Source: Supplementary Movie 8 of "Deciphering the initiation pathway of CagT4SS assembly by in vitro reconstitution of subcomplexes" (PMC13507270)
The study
The authors purify recombinant Helicobacter pylori proteins (CagX, CagY, CagM) of the Cag type IV secretion system and study, outside the cell, how they interact, using electron microscopy, hydrogen-deuterium exchange and high-speed atomic force microscopy (HS-AFM).

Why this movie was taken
It is one of three matched movies in which wild-type CagM or one of two charge-reversal mutants is added to a CagX ring. Here the mutant is CagM NTD-EK, with six charged residues near the N-terminus (29-36) switched to the opposite charge. CagX (3.33 µM) was first immobilised on APTES-treated mica, then the mutant (714 nM) was added. No cells and no fluorescence: colour is surface height, dark low and white high (bar in nm; its maximum differs between frames, 7.2 in the first and 6.5 in the last). Single panel. Each scan takes 0.15 s, with 1 frame on and 5 off to limit disturbance by the tip, so about 0.9 s between images; the printed clock runs from 0 to 191.70 s. Scale bar 15 nm.

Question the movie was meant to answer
What happens at and around the CagX ring over time when this CagM mutant is present?

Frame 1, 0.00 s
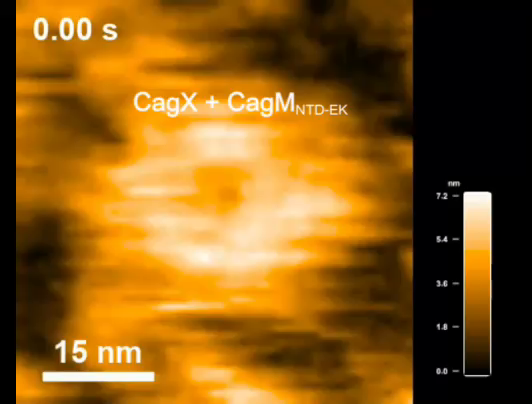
CagX is one of the proteins that build the core complex of the Cag type IV secretion system, the envelope-spanning machine *Helicobacter pylori* uses to deliver the oncoprotein CagA into gastric epithelial cells. In published structures CagX, a VirB9-like protein, runs through two stacked rings: a 14-fold outer membrane cap, where it meets CagY, CagM, CagT and Cag3, and a 17-fold periplasmic ring made of CagX and CagY only [PMC11024343]. Here purified CagX sits alone on mica, with no membrane or other Cag partners, and meets CagM whose N-terminal charges (residues 29-36) are reversed. If wild-type CagM docks through electrostatic contacts made by this segment, the mutant should bind the ring poorly, briefly or in the wrong place; if not, it should still accumulate there.

At the start, CagX is already assembled into a ring: an uneven wall, roughly 5-7 nm high and 20-30 nm across, surrounds a lower centre several nanometres wide. Heights count from each scan's lowest point, so the wall stands only about 3-4 nm above its surroundings. The wall is lumpy and its subunits are unresolved, so its stoichiometry cannot be read. Intermediate-height material around the ring could be loose CagX, CagM mutant or both, since height does not identify a protein. Streaks along the scan lines may be mobile protein or unstable tip contact. One frame cannot show whether the mutant has bound; later changes in the rim, centre and surroundings will be the test.

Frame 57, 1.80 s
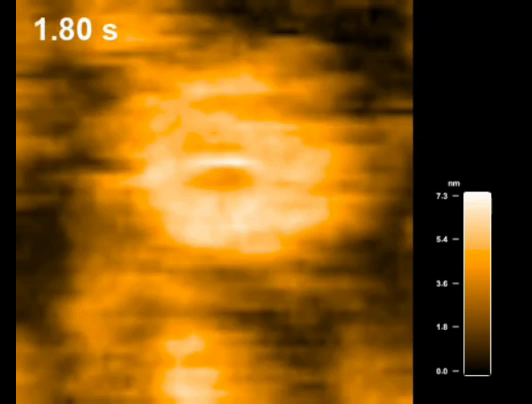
The CagX ring holds together over these two seconds, so its subunit contacts survive the mutant and repeated scanning, but there is no sign yet that CagM NTD-EK is building up on it. The wall stays near 5-6 nm and about 25 nm across. Its lower part now looks smoother and better bounded, while the tall lump on the upper wall has given way to a lower, broken arc. Flexible or loosely held CagX could shift like this, as could a protein leaving that site; two scans cannot separate these from variable tip contact.

The centre is still low, but a narrow ridge of about 7 nm now crosses it, leaving a hollow on each side. It could be a CagX segment or a mutant molecule briefly spanning the lumen. Because it lies along the scan direction and fills only a few lines, it may equally be momentary tip contact. It counts as binding only if it recurs in the same place.

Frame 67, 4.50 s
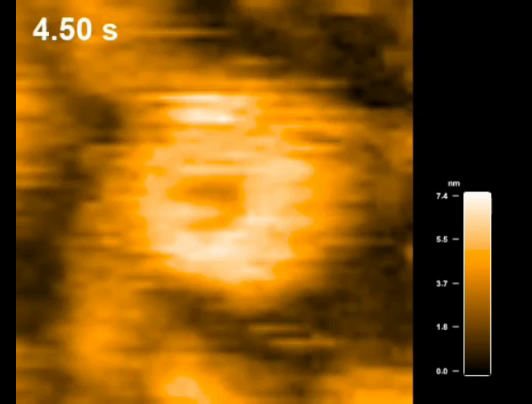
The CagX ring stays assembled but its wall keeps changing height, and CagM NTD-EK still shows no lasting foothold on it. The lower wall is the steady part, at about 6.5-7.4 nm in every scan. The upper half fluctuates: its upper-left side peaks near 7.5 nm at 3.6 s, and by 4.5 s a raised patch of about 6.5-7 nm is left only at the upper edge. The right wall dips from about 7 nm to below 6 nm at 3.6 s and is above 6 nm again by 4.5 s, so this was not a permanent loss of subunits. Flexible CagX segments or brief mutant contacts could both do this, though the streaked patches may be partly unstable tip contact.

The ridge along the lumen is still faintly there at 2.7 s, at about 6 nm, and is gone by 4.5 s, so it does not count as stable binding. The centre fills to nearly 5 nm at 3.6 s and is open again at 4.5 s, at roughly 4 nm, with only a short projection reaching in from the left wall. Low streaks now lie just beyond the lower wall, possibly mobile protein, but nothing has collected there.

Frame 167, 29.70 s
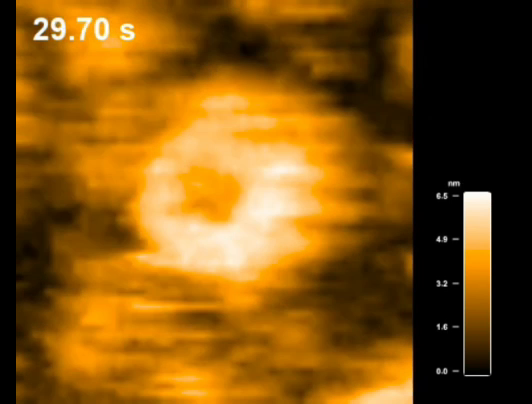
The CagX ring makes short-lived contacts around its outside and contracts to a compact, rounded form, so CagM NTD-EK, if it is the visitor, is not accumulating. The ring's tall part shrinks from about 26 nm across at 4.5 s to about 22 nm from 20 s on. It may be losing loosely held CagX or weakly bound mutant, or its segments may be packing more closely.

By 12.6 s, material about 5 nm high lies outside the upper-left wall and the right wall extends outward. Both features are still there at 17.1 s and gone by 20.7 s. Lasting several seconds, they are unlikely to be single-scan tip noise. They could be weakly bound mutant coming and going, or loosely tethered CagX swinging out, and height cannot tell these apart. An arm also reaches out from the lower-right wall at 26.1-27.9 s.

The upper edge carries a raised patch in most scans from 4.5 to 20.7 s, at close to the same place, before falling to about 5-5.5 nm with brief returns to 6 nm. That suggests a favoured contact site or a mobile CagX segment, but not accumulation.

The lumen stays open at roughly 3-4 nm. The right wall is tall again at 29.7 s, so CagX still holds together without gaining a lasting outer layer.

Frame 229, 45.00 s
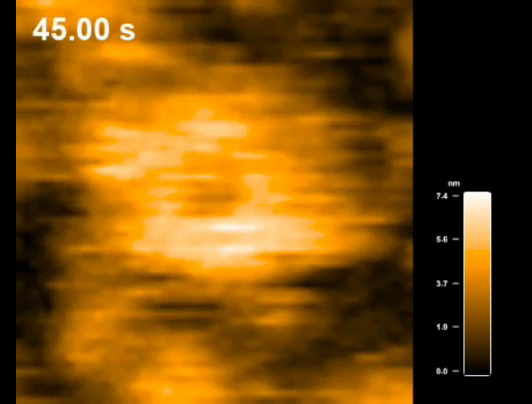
The CagX ring keeps its compact, open-centred form until about 36.9 s, then becomes broader and less ordered, mainly along its upper half. By 39.6 s its upper wall is uneven and material has reappeared outside the upper-left wall, near where it sat at 12.6-17.1 s. This material is still there at 45.0 s, roughly 5-6 nm high, so the compact form at 29.7 s was a pause between contacts, not an end state. The ring's tall part widens from about 21-22 nm across to about 28 nm at 43.2 s and is still about 24 nm at 45.0 s.

Return to one site suggests a favoured patch for weak CagM NTD-EK binding, or a CagX segment that repeatedly swings outward. The lumen narrows and shallows at 42.3 s, is overlaid at 43.2 s as a ridge of about 7.5 nm crosses the upper wall, and shows a low centre again at 45.0 s, so it is not stably plugged.

The lower wall stays tall and continuous while the upper wall is patchy, which probably reflects local loosening or mobile protein; the higher height-scale maximum exaggerates its fading, and streaking hinders reading. Subunit loss cannot be concluded unless the gaps persist.

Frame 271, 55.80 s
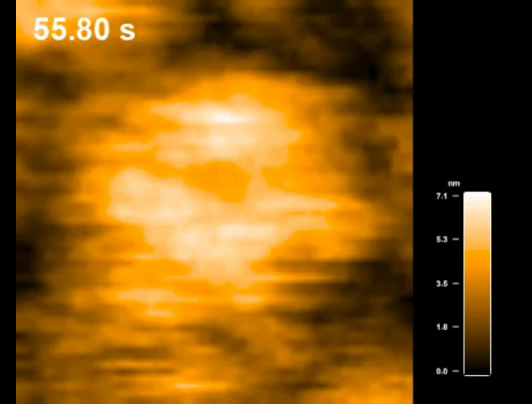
The CagX ring first recovers, then gains extra mass on two sides at once and spreads. At 46.8 s the upper and lower walls are both tall around a round, open lumen. The patchy upper wall was therefore a reversible disturbance, not subunit loss.

By 48.6 s streaked material 5-7 nm high obscures the lumen, and from then until 55.8 s the left and lower-left wall stays thickened while its outline changes. The upper wall gains too, standing at about 6-7 nm in every scan over the same seconds. The tall part of the ring grows from about 26 to 28-29 nm across. At the end the left mass forms a broad lobe about 5.5-6 nm high, below the earlier upper-left contact site. The lumen reopens only partly, becoming a slit at 54.0 s and a small, shallow hollow at 55.8 s.

CagM NTD-EK may be binding weakly at several places along the ring, which would mean the charge reversal does not abolish contact. Alternatively, CagX may be splaying outward and narrowing its own lumen. Seven seconds does not establish stable docking, and the thin rightward arms and low patches beyond the lower wall are too brief or streaked to count as binding.

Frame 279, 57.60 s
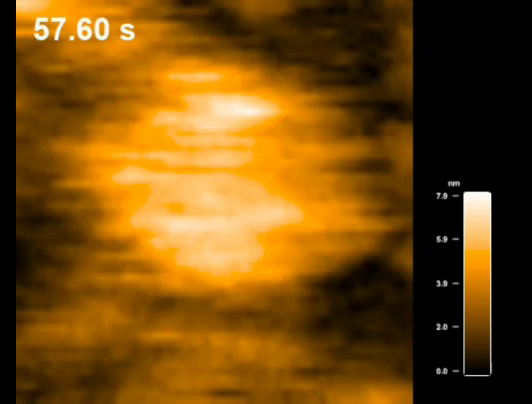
The CagX ring keeps its left-side mass through these two scans and adds height elsewhere, so this contact has not yet let go. The left wall still averages about 5.5 nm; it looks thinner because the height-scale maximum rises. Only the outermost fringe is trimmed, from about 4.5 to 4 nm. The low patches beyond the lower wall have gone, so nothing is building up there as an outer layer.

A ridge of about 7 nm runs along the lower wall at 56.7 s and drops slightly by 57.6 s, when the upper wall rises from about 6 to above 7 nm. The lumen closes further: its hollow is shallower at 56.7 s, and by 57.6 s its former position stands near 6 nm, merged with the lower wall. The scale maximum rose over this interval, so the filling is not a contrast effect. CagM NTD-EK may have settled on the ring's face, or CagX segments may have folded inward. The upper half is broken into streaks, so mobile protein or unstable tip contact could contribute. One filled scan is not a stable plug, nor evidence of disassembly.

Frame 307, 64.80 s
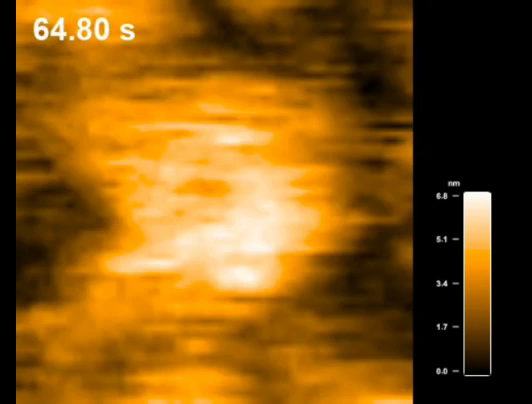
The CagX ring sheds its extra mass on several sides almost at once, after carrying it for about 14 s. The left wall holds near 5.3-5.5 nm on average through 62.1 s, and the upper wall stands at about 7 nm from 57.6 to 62.1 s. Between 62.1 and 63.9 s both fall by about 1 nm, and the tall part of the ring shrinks from almost 30 to about 22 nm across. So even this broad gain was reversible.

A separate contact appears at the lower left as the rest leaves: streaks near 5 nm at 61.2-62.1 s become a distinct patch above 6 nm at 63.0 s, gone at 63.9 s. By 64.8 s only a short arm joined to the wall remains, while the lower-right wall is thick and tall. The patch may be material released from the ring, though the frames do not trace its transfer.

The filling of the lumen also reverses: a small hollow returns by 59.4 s, blurs, and is open again at 64.8 s, about 4 nm high.

Weakly bound CagM NTD-EK dissociating together, or splayed CagX folding back, would look the same. The lower-left streaks may be partly tip contact, but the 63.0 s patch spans many scan lines, so it is probably protein. No outer layer has formed.

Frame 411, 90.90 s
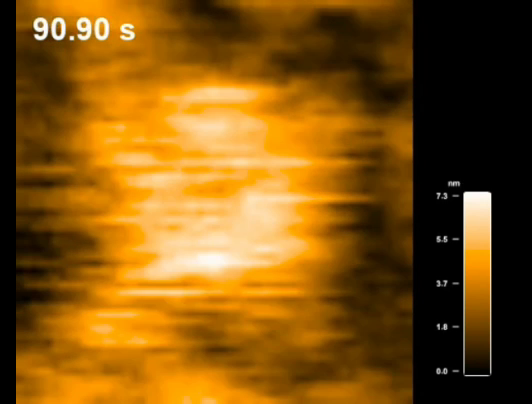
The CagX ring survives another 26 seconds, but its mass becomes lopsided and material keeps recurring at its upper side. The ring is compact with an open lumen of about 3.3 nm at 66.6 s. Its upper wall then reaches 6-7 nm in most scans, sinking briefly to about 5.4 nm at 73.8 s, and ends as a rounded lobe about 6 nm high. This suggests a favoured site, where CagM NTD-EK may rebind weakly or a flexible CagX segment may extend.

The lower half stays thick and tall, about 6.5-7.5 nm. At 72.0 s nearly the whole body, lumen included, rises to about 6-7 nm for one scan, as if protein briefly lay across it or the tip lost contact. The lumen reopens, clearly so at 81.9 s, and narrows to a streaked slit by 90.9 s. Repeated reopening argues against a stable plug.

A looped arm on the upper left at 86.4 s is not held. A separate patch beyond the lower-left wall reaches about 6 nm at 87.3 s, vanishes by 89.1 s and is back near 5 nm at 90.9 s, close to the 63.0 s patch. It could be loose protein visiting the same spot, but streaking across the background too points to some tip instability. No complete outer layer has formed.

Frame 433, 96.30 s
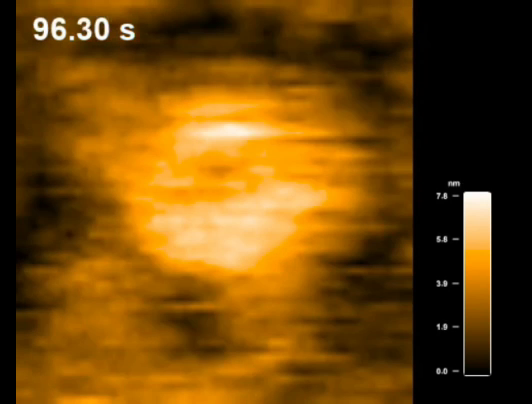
The CagX ring briefly loses and then regains extra mass at its upper wall, while the rest of its rim keeps rearranging. The upper lobe is a small patch about 6 nm high at 91.8 s and sinks into the wall near 5.5 nm at 92.7 s. It is above 6 nm again from 93.6 s, separates at 95.4 s, and ends as a short ridge of more than 7 nm. Such quick returns strengthen the case for a favoured site: CagM NTD-EK may rebind there, so reversing its charges need not abolish contact. A flexible CagX segment tethered to the ring would explain the lobe equally well.

The lower-left patch and arm are gone by 92.7 s, so that contact was temporary. The lumen reopens at 92.7 s, narrows to a slit, and finishes as a shallow hollow about 4-5 nm high, shifted toward the upper ridge. The lower half peaks above 7 nm at 91.8 s and stays a broad block of about 6.5-7 nm, but the upper side walls are low and broken, perhaps because CagX there is loosening. No outer layer has formed.

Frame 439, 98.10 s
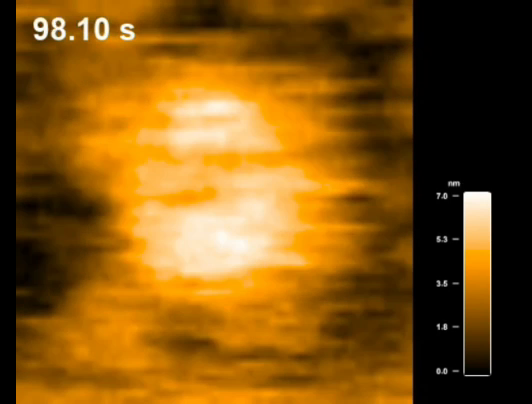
The CagX assembly gains mass at its upper site and now looks like two joined masses rather than an open ring. The short ridge there becomes a compact lobe about 6 nm high at 97.2 s, then a broader cap of about 6-7 nm at 98.1 s. Material has stood above 6 nm at this site in every scan since 93.6 s, which strengthens the case for a favoured contact. CagM NTD-EK may be lingering or rebinding there, but CagX rearranging from its own upper wall could build the same cap.

The lumen is reduced to shallow slits near 4.5-5 nm, and the lower block peaks at about 7 nm. It is now unclear whether the gap below the cap is the original lumen or a boundary between the cap and a filled ring. Right-hand projections at 97.2 s retract by 98.1 s, so they look transient. Low material of about 3-3.5 nm at the lower left appears stronger partly because the height scale changed, and no outer layer has formed.

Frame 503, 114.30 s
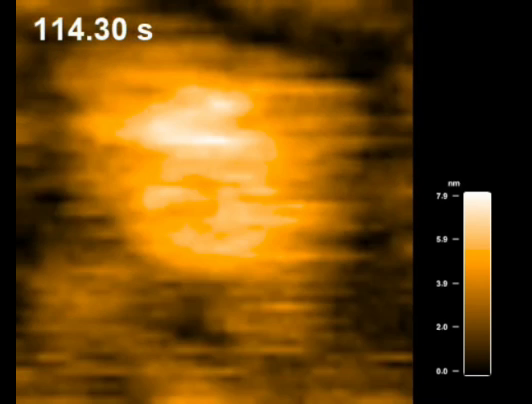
The CagX assembly first loosens its upper cap, then fills and rebuilds extra mass at the same site, so contact there is recurrent rather than a steady build-up. By 99.9 s the cap is a broken strip near 5.5 nm and a rounder ring with a shallow hollow of about 4.5 nm has returned. The two-part look at 98.1 s was therefore a temporary state, and the gap was probably the lumen.

Through 103.5 s most height lies in the lower-right wall. Within the next scan or two the whole body rises: at 104.4-105.3 s the lumen fills to about 6-7 nm and the upper half reaches nearly 8 nm, while the surrounding surface does not rise. The lumen falls back to about 5 nm, but the tall upper mass stays, mostly near 7 nm and about 8 nm at 111.6 s, with dips to about 6.5 nm at 110.7 and 112.5 s. At 114.3 s it stands 1-2 nm above the lower wall in the same scan, so a changed height scale cannot explain it. CagM NTD-EK may be rebinding or lying over CagX here, but CagX shifting within the assembly would also fit, because the lower wall drops from about 7 to 6 nm.

The lower half remains joined, with small hollows near 5 nm, while the lower-left streak at 99.9 s does not last. No outer layer has formed.

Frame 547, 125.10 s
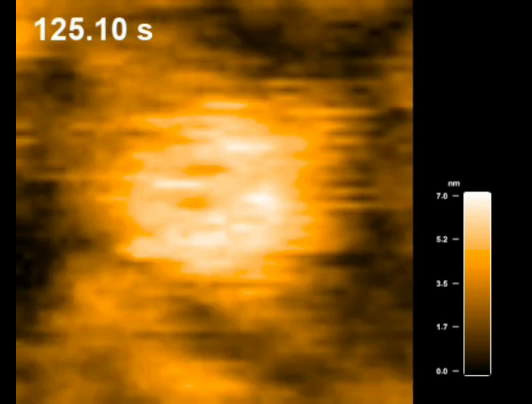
The CagX assembly loses its tall upper mass and rounds up again, so even the longest single-site contact so far, about 17 s from 104.4 s, was reversible. Through 121.5 s the mass stays at about 7-8 nm. It is compact at 115.2 s, splits into two strips by 119.7 s, and is smaller and shifted rightward at 121.5 s. It drops to about 6 nm in one scan, and by 123.3 s the upper wall is only about 5-6 nm high. The height scale barely changes, so this rapid loss is not a contrast effect.

The lower wall rises at the same time, from about 6 to 7 nm, reversing its earlier drop. CagX shifting or tilting within the assembly could do this, though CagM NTD-EK leaving after a weak stay would also fit.

An irregular hollow at 123.3 s fills for one scan at 124.2 s, when walls and centre all stand at about 6-7.5 nm. At 125.1 s two small hollows near 4.5-5 nm have returned, separated by a thin ridge that may be tip contact. The lumen is thus only partly open, and no outer layer has formed.

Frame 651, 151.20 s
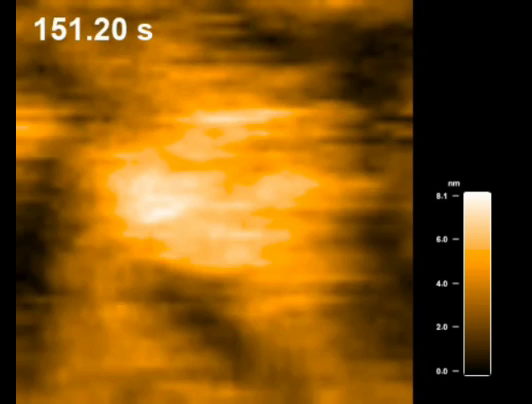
The CagX ring stays rounded and regains an open lumen, then abruptly gains mass on its left wall, so height now gathers away from the upper site. After one filled scan at 126.9 s, a single round hollow, about 4 nm high, opens at 133.2 s inside a wall thickest at the lower right. The tall part is again only about 23 nm across. A ridge lies across the lumen at 129.6 s and again at 137.7 s, as at 125.1 s; this recurrence makes a flexible protein segment plausible, although tip contact remains possible.

By 142.2 s the lumen has nearly filled. One scan later, at 143.1 s, a compact left mass of about 7 nm is in place, near the earlier left lobe but taller. It stays in every scan and reaches about 7.5-8 nm at 151.2 s. The whole body is briefly filled to 6-7 nm at 148.5 s. Arrival within a second suits CagM NTD-EK landing on or beside the wall, but CagX tilting or folding over itself could be as fast.

The upper and right walls now look broken, partly because the height scale expanded, so subunit loss cannot be concluded. No outer layer has formed.

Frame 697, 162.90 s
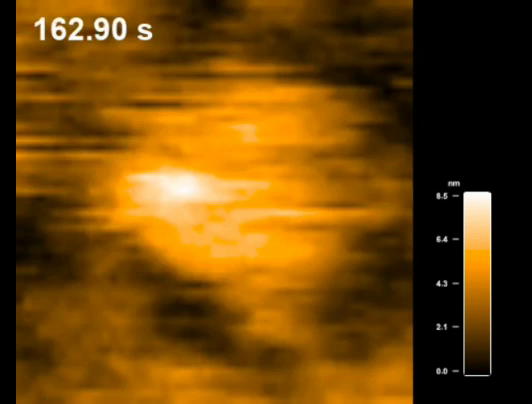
The CagX ring's tallest mass moves from the left wall to the upper wall, then the lower half, and back to the left, so no site is held permanently. The left mass stays near 7-7.7 nm in every scan through 156.6 s, about 13 s since it appeared. At 157.5 s it has dropped to about 6 nm, and by 158.4 s the upper wall forms the tallest strip, still about 7 nm at 160.2 s. At 162.0 s neither site is tall and the lower half stands highest, at about 6.5 nm. One scan later a compact left mass reaches more than 8 nm while the upper wall stays near 6 nm or below.

CagM NTD-EK leaving one favoured site and rebinding another would look like this, and so would CagX redistributing within a flexible ring; because both sites are low at 162.0 s, the frames do not show mass passing directly between them.

The wall is rounded again at 154.8 s, so its broken look at 151.2 s was not subunit loss. Small hollows near 5-5.5 nm come and go, leaving the lumen mostly filled. Material of about 4-5 nm stays beyond the lower-right wall, probably surface-held protein, without growing into an outer layer.

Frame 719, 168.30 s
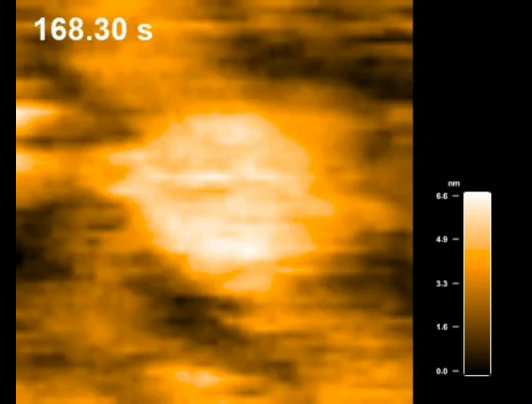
The CagX assembly loses its tall left mass almost at once and settles into a flatter, rounded form, so this peak was another brief state. The mass falls from about 8.5 nm to a pointed projection near 6 nm within one scan interval, and the lower wall becomes the highest part. Height then rises again at 165.6-166.5 s, to about 7 nm along the upper wall and in streaks on the left, with the lumen filled to nearly 6 nm, before flattening. The body's apparent brightening at the end mostly reflects the lower height-scale maximum; most of it stays near 5-6 nm.

The left point is weak at 164.7 and 166.5 s but returns at 165.6 and 167.4 s, and short arms remain at 168.3 s. A flexible CagX segment swinging from this wall would explain such quick returns, as would CagM NTD-EK rebinding weakly; tip contact could sharpen the arms.

Small hollows at 163.8-164.7 s largely disappear, then one reappears at 167.4 s and only a shallow slit near 4.5-5 nm remains at the end. The lumen is still mostly filled. Low material of about 4-4.5 nm stays beyond the lower-right wall, and no outer layer has formed.

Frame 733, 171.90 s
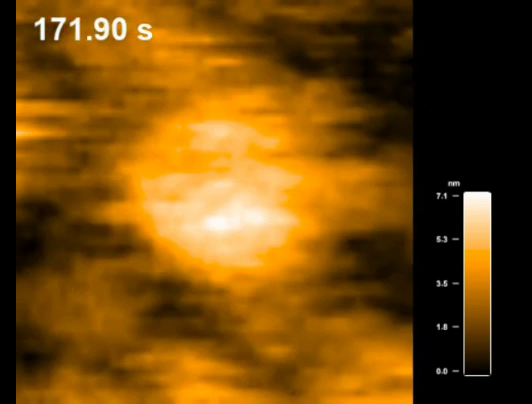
The CagX assembly pulls in its left side, then concentrates its height in the lower half, so the flat, rounded form was another passing state. The short left arms are gone by 170.1 s, which fits a mobile CagX segment or a brief CagM NTD-EK contact better than stable docking.

At 171.0 s the body is still rounded, with a small patch at its upper edge and a lower half near 6-6.5 nm. One scan later a compact peak of about 7 nm stands just below the centre. The upper-left wall eases from about 5.1 to 4.6 nm over two scans; the higher scale maximum makes it look like a larger fall. The mutant could be resting on the ring's face, or CagX could be folding inward; the small upper-left drop is only weak support for the ring tilting as a whole.

A shallow slit beneath a thin ridge at 171.0 s is not held, and the lumen stays mostly filled. The upper patch remains joined by a narrow neck, so neither subunit loss nor an outer layer is evident.

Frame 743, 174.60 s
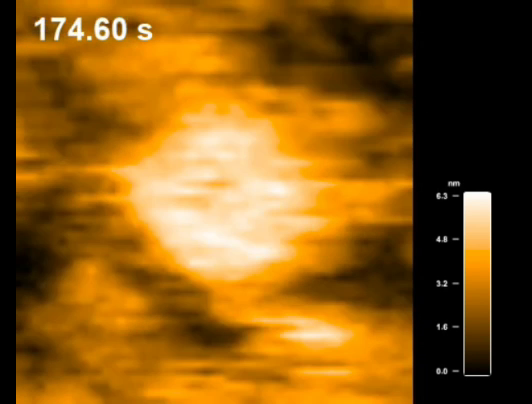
The CagX assembly spreads its height out again, and its central peak proves as brief as the others. The peak becomes a ridge of about 7 nm across the lower half at 172.8 s, and one scan later the tallest point is on the left wall, also near 7 nm. By 174.6 s the body is a fairly even mass of about 5-6 nm, with only a shallow hollow near 4.5-5 nm at the centre. The upper-left wall stays between about 4.6 and 4.9 nm throughout, so it is not gaining or losing subunits while the peaks move. Mobile CagX segments could raise one spot after another, though CagM NTD-EK hopping across the ring's face would look similar.

Beyond the lower-right wall, the surface rises to about 4-4.5 nm at 173.7 s, then carries a separate patch near 5.5-6 nm. The lower height-scale maximum exaggerates its brightness, but the rise is real. This could be mutant or loose CagX arriving; its thin, streaked shape suggests mobile protein, and one scan does not make it a bound neighbour.

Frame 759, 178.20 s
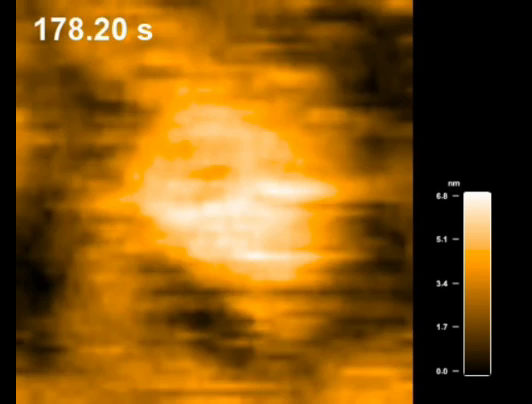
The CagX ring keeps its rounded body and holds a small off-centre hollow in every scan, while the separate patch beyond its lower-right wall fails to stay. That patch falls from near 5.5-6 nm to about 4 nm by 175.5 s, and only low material of roughly 3.5-4 nm remains there. It was therefore a brief visit by mobile protein, either CagM NTD-EK or loose CagX, rather than a bound neighbour.

The hollow stays near 4.5-5 nm, sometimes split by a thin ridge. Its repeated position suggests that it is a remnant of the lumen, narrowed by CagX segments or mutant lying over the ring.

The lower half is again the taller part, about 6-6.5 nm at 178.2 s, against 5-5.5 nm in the upper wall. This fits CagX tilting within an intact ring, though weakly bound mutant could add height. The right-hand projections change between scans and are partly streaks, so they do not show docking. No outer layer has formed.

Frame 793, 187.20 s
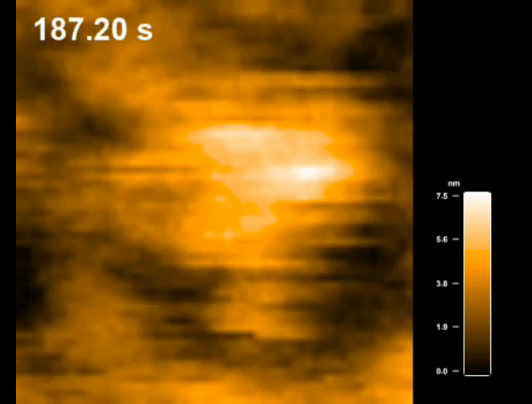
The CagX assembly fills and rounds up, then opens on its left and loses its lower-left part, its most marked change so far. At 180.0 s it is a compact, mostly filled body near 5-6 nm. At 181.8 s the left wall has parted and the ring is a C whose gap runs into the lumen, down to about 3.3 nm. At 183.6 s a low upper lobe joins a taller lower block by a right-hand bridge, and the left notch is still there at 184.5 s.

The lower part then collapses: it stands near 6 nm through 184.5 s but only about 4-4.5 nm from 185.4 s on, and the lower-left quadrant, about 5.4 nm at 180.0 s, is near 3.6 nm at 186.3-187.2 s. The body's lower edge has drawn in by about 4 nm while the surface around it stays put, so the sample has not simply drifted. An upper-right mass above 7 nm stands tall at 187.2 s. CagX may have shed subunits from this side, or the ring may have slid or tilted away from it; the peak may be weakly bound CagM NTD-EK. The same study's recording of CagX alone, scanned continuously, also shows the wall opening within about 4 s, so such a gap does not require CagM.

Low material near 4 nm recurs below the body without growing into an outer layer.

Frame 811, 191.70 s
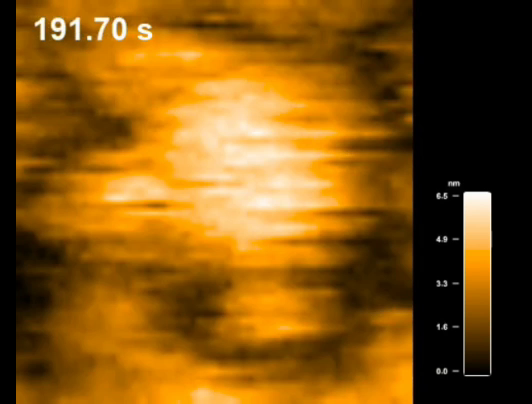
The CagX assembly rounds up again but not where it was, so the loss on its lower-left side was not a one-scan disturbance. By 188.1 s the body is rounded and near 5.5-6.5 nm, with only a shallow notch on its left. The place where its lower and lower-left wall stood before 185 s stays at about 3-4.5 nm to the end. The remaining body is centred some 4-5 nm away, toward the upper right, and its tall part is only about 21-22 nm across. CagX may have shed subunits from that side and closed up, or the whole ring may have slid; the frames do not decide, but the ring did not fall apart.

Its outline and tall strips keep shifting, and it ends as a mostly filled mass of about 5-6 nm with no clear lumen. CagX segments folded inward, or mutant lying over the ring, could hide the opening, though streaking limits the view.

Beyond the left wall, low material near 4 nm at 190.8 s becomes a patch of about 5-5.5 nm at 191.7 s. This may be CagM NTD-EK or loose CagX, but one scan cannot show docking. Lower material beneath the body stays without growing.

Over the whole movie, contacts come and go without forming a lasting outer layer. That fits weak mutant binding or CagX flexibility; only comparison with wild-type CagM can show what the charge reversal changes.

